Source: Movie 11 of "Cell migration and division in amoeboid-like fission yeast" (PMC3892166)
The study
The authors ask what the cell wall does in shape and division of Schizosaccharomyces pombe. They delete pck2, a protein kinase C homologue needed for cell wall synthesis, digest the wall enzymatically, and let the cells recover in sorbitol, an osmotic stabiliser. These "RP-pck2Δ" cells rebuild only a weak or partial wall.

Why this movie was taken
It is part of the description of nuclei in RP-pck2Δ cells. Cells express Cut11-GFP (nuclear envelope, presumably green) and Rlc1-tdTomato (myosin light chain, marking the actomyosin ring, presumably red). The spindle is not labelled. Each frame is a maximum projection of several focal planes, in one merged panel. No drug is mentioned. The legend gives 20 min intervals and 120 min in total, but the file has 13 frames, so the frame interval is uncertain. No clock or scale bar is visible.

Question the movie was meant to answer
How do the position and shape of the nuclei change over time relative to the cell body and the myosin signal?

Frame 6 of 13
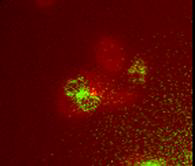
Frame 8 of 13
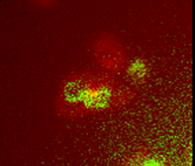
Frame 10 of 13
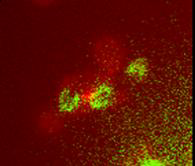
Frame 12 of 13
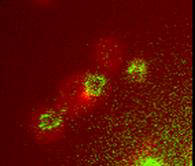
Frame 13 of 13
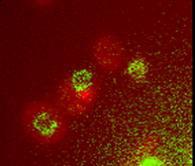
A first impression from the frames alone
The cell splits into two single-nucleus lobes by extruding cytoplasm, with no myosin at the neck. Frames: no bulge is seen through frame 9. It appears empty of Cut11 in frame 10, takes in one nucleus in frames 11-12, and is a large rounded lobe by frame 13. The main body's haze shrinks over the same frames, and the tapering extension at its far end shortens in frame 10 and is gone afterwards. Each lobe ends with one nucleus. The only strong Rlc1 focus stays deep in the main body, away from the neck. Known: rod-shaped fission yeast partitions nuclei with a spindle and a medial ring. Inference: a local wall failure could let pressure or cortical contraction drive out cytoplasm and a nucleus. That would be a ring-independent, division-like partition, loosely like the extrusion of wall-deficient bacteria. The movie ends before any final separation.

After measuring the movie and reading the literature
Weak-walled yeast squeezes out a nucleus-carrying lobe
One fission yeast cell with a damaged wall pushes out a rounded lobe that takes in one of its two nuclei through a neck where no strong myosin signal is seen, and the source paper already shows and explains this same cell.

Tests that this movie cannot supply come first: it has no wall, membrane or spindle marker and no perturbation, and it ends before separation. It follows 1 cell with two nuclei. Wall rupture, pressure and the lack of a spindle therefore rest on the source paper.

What is seen is real. Fission yeast normally divides with a myosin ring and a septum. Here a lobe absent through frame 9 covers 714, 876, 1125 and 1467 px in frames 10-13, while the main body falls from 3664 to 2101 px and its older extension from 926 to 0. The summed red haze ends 5% lower, which fits material moving within one cell, although total area jumps 11% in frame 10 and the neighbour dims. Drift is small.

Both nuclei are in the main body in frame 10. One lies across the neck in two unequal parts in frame 11 and is one object in the lobe in frames 12-13. Summed Cut11 of the pair falls by about 40% over these frames; overlap and display scaling may explain this, but some loss of nuclear material is not excluded.

The myosin focus stays 26-35 px from the neck. Neck red is within the range of ordinary haze. An artificial bar at 30% of the focus stands out there, but one at 10-20% is mostly lost, so a weak ring could be missed. The neck widens from 18 to 27 px, so no closing is seen.

Of 5 other movies, 2 show a lobe with no ring at its neck and 0 show nuclear entry without mitosis.

The best explanation is outflow through a wall hole, with the nucleus carried along. Contraction may contribute: protrusions fail to start when actin or secretion is blocked. Against contraction as the main force, 11 of 14 protruding cells divide in latrunculin B and protrusion grows faster at lower sorbitol.

The finding is already published in the source paper. Fig. 6 is this cell, with bright field, the retraction, both nuclei and the deformed nucleus marked. The text gives 7 of 15 binucleate cells moving a nucleus without a spindle, so 8 of 15 did not, and 23 of 37 separations without a detectable ring. It also makes the comparison with wall-less bacteria. The nearest outside paper opened, on Listeria L-forms, shows a bacterial vesicle-and-tube version. What is left is a small measurement on one cell.

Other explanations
1. Neighbouring cell or focus change: about 0.02. For: sudden appearance in frame 10 and a rise in total area. Against: nucleus crosses from the main body; bright field shows a lobe of this cell.
2. Late mitosis or spindle parts the nuclei: about 0.05. For: touching nuclei move apart in frames 6-9; no spindle marker, so not testable in this file. Against: both nuclei named from 0 min and treated by the paper as pre-existing.
3. Contraction of the cortex or old protrusion contributes: about 0.2, not exclusive with the best explanation. For: retraction coincides with lobe growth; actin is needed for initiation. Against: 11/14 divide in latrunculin B; sorbitol dependence. Untested here.
4. Weak myosin at the neck: about 0.15. A strong bar is excluded, but one below about 20% of the focus, or outside the imaged planes, is not. The Rlc1 panels of Fig. 6 show none.
5. Nucleus cut with material lost: about 0.1. For: two parts in frame 11 and the fall in summed Cut11. Against: one object in frames 12-13, with N2 signal 30 to 36 thousand. The paper reports occasional partial or total nuclear pinching and cites this cell.

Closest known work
PMC3892166 (opened): the source; same cell and same reading. Left as new: only the frame-by-frame haze areas and the neck detection limit for one cell.
PMC5123018 (opened): Listeria L-forms make extracellular vesicles independently of FtsZ, joined by tubes with cytoplasmic transfer. Same: partition of a wall-deficient cell without the ring protein. Differs: bacteria, no nucleus, tubes rather than a hole in a wall.
Leaver 2009 and Mishra 2012: cited by the source, not opened.
PMC5863765: opening of abstract only, different event.

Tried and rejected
Neighbouring cell, drift and repeated frames were tested and do not explain the lobe. Summed Cut11 as a measure of nuclear loss was not relied on, because nuclei overlap before frame 11 and display scaling varies; its fall runs against a clean passage and is reported. Frame 1 was left out of segmentation (raised green background). Red was median-filtered because nuclear texture appears in it. An earlier reading that neck red equals haze was narrowed by the added-bar test. Searches found no closer case.

